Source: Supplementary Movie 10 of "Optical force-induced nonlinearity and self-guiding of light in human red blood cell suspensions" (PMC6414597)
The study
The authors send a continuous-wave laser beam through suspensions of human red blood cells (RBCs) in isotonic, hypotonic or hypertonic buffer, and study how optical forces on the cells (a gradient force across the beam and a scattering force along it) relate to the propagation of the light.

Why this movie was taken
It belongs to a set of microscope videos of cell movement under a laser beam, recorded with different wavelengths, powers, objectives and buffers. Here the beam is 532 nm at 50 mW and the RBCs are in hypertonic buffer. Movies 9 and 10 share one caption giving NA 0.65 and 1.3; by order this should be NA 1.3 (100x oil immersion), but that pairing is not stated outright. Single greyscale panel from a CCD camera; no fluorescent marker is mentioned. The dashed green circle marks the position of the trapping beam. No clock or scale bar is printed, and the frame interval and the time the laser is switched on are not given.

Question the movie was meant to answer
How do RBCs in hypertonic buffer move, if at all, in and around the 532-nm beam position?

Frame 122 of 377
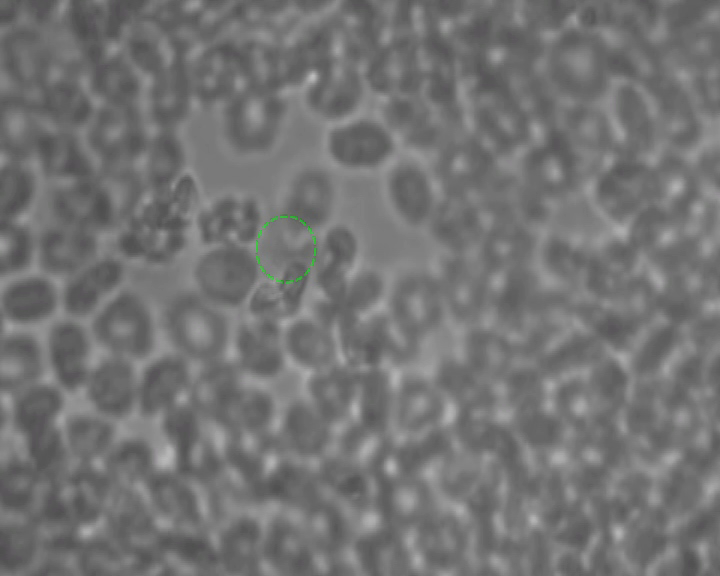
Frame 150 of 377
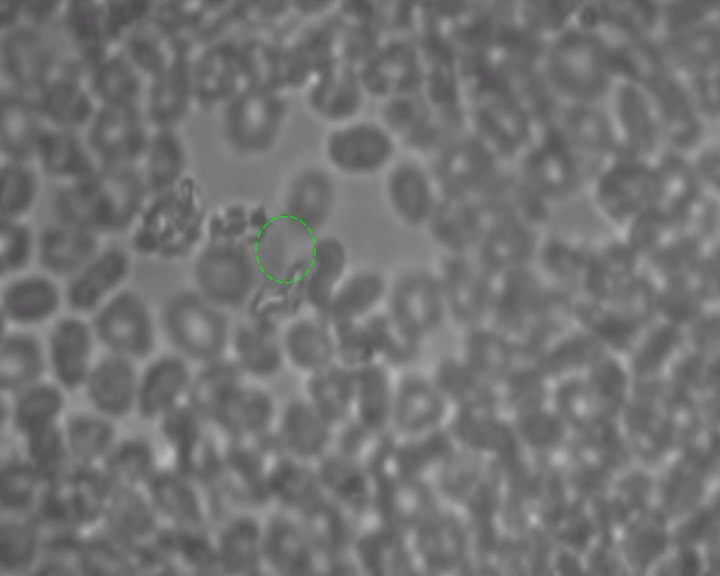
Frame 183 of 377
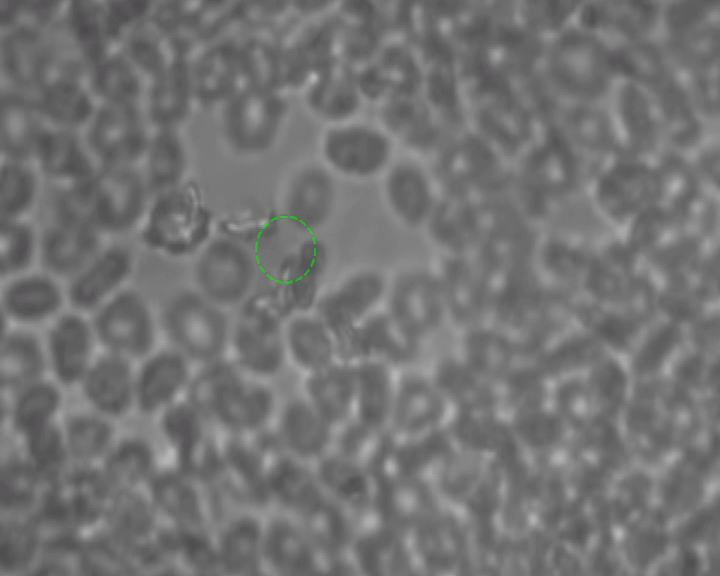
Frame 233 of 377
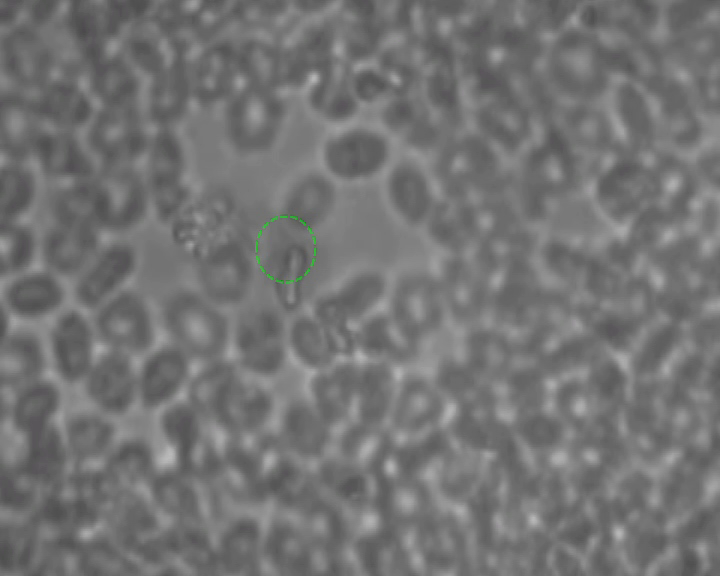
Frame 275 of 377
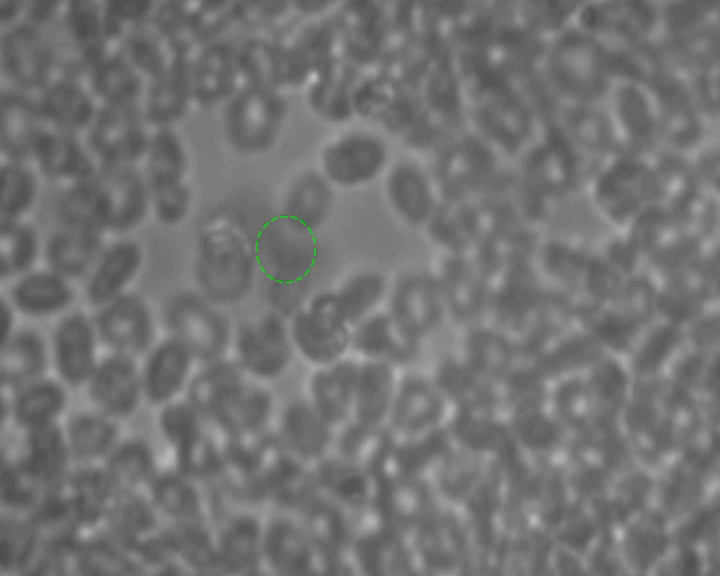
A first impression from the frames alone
Three cells at different positions leave focus almost together, while the trailing pair changes appearance. Seen: at frame 183 all three cells are sharp and separate. By frame 202 they are faint, and by frame 213 essentially gone. Over the same interval the trailing pair changes from a dark-rimmed body to a field of small bumps, and nearby layer discs look the same. Inference: independent capture by a static beam would more simply give staggered losses set by each cell's distance. Near-synchrony suggests a shared axial event, such as a pulse of heated buffer, cells stuck together and lifted as one, or a change in beam power once an obstructing cell cleared. The notes call this 'one after another' and do not discuss synchrony. The sampling here is about ten frames, so coincidence remains possible.

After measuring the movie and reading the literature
Two cells fade together, but not three
Near a green laser spot, two red blood cells blur out of view at about the same time, but the third cell said to vanish with them becomes sharper and fades about 60 movie frames later, so one event shared by all three is not supported.

Tests that cannot be run come first: no depth imaging, power log or frame interval exists, so neither the direction of cell motion nor its cause can be tested. Only timing is measured.

The first reader saw three cells around the beam leave focus together between frames 183 and 213. Two of the three do. The file holds 81 distinct pictures in 377 frames, so that window contains seven. The streak and the mottled cell both reach half of their sharpness near frame 197, although their sharpness peaked at different times, near 178 and 145.

The third, upright cell does not leave. In a box that follows it, sharpness rises from 1.11 at frame 183 to 1.42 at 224 and falls to 0.79 only at 266; the images show a crisp hairpin. A fixed box dips over 183-206, and plain contrast in the moving box declines slowly; both go against this reading but do not show a disappearance. The trailing body does change from dark-rimmed to bumpy and softens in the same interval, then fades near 248-262.

Half-fades of five followed bodies lie at about 89, 197, 197, 248 and 262. Under a rough random model, a pair this close arises in 38% of trials. The far field and the disc between the two fading cells barely change, which excludes a focus shift and makes a pulse lifting everything unlikely. It does not exclude a weak local link between two cells.

The one comparable movie gives a mixed answer. In Movie 9, three of four boxes near the beam peak within frames 24-38, so joint changes can occur early, perhaps at laser onset; later, two exits are about 60 frames apart. Movies 4, 7 and 8 were viewed only as sampled frames.

The source paper already reports cells being drawn to the 532-nm focus at low NA and pushed out of the plane by scattering force, called 'self-cleaning'. Its Figs 1, 3, S1 and S4 show no exit timing. Image scale suggests that this movie is the NA 0.65 one (inference). Single-cell calculations likewise give firm sideways but weak axial hold.

I conclude that the three-cell synchrony is wrong, a two-cell coincidence is real at this sampling, and known cell-by-cell clearing is enough to explain it. Little is new beyond the exit times.

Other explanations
Weak local coupling (two neighbours affected together by light redistribution or flow): about 0.15. For: the pair, the trailing body softening at the same time, and early joint changes in Movie 9. Against: the beam centre cleared about 100 frames earlier and the upright cell is spared. Needs a power trace and depth imaging.
Shared axial pulse of heated buffer or a power change acting on all: about 0.05. For: some haemoglobin absorption at 532 nm, which the supplement calls relatively low. Against: upright cell sharpens, intervening disc nearly flat.
Stuck cells lifted as one: about 0.02. Against: streak and mottled cell are separated by a disc and clear space.
Focus, stage or splice artefact: about 0.02. Against: flat far-field sharpness, registration and brightness.
Tilt without leaving the plane: may explain the trailing body's change; unlikely for streak and mottled cell, which do not return by frame 373.

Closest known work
Nearest: PMC6414597 (source, opened): same phenomenon, cells drawn in then pushed out of plane; no exit times or order. PMC13671685 (passages opened): calculations for single cells, firm sideways and tilt confinement, weak axial hold dominated by scattering; no groups of cells. PMC7140472 (review, passages opened): gradient and scattering forces, red cell turning edge-on, heating. PMC7644619 (not opened, search opening only): heat-driven flow moving beads and Jurkat cells with an added absorber. Left as new: only the exit times of five bodies in one movie, which is detail and not a new effect.

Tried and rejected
Focus or stage shift and brightness change. The dip of the fixed box on the upright cell's head at 183-206: not a loss of that cell, since a box moved with it rises and images show it sharp. My earlier statement that Movie 9's early joint brightening was unmeasured is replaced: it was measured and partly goes against pure serial exit. A far patch in Movie 9 drifts only from 0.29 to 0.25. Four literature searches found no closer report of joint red cell exit.

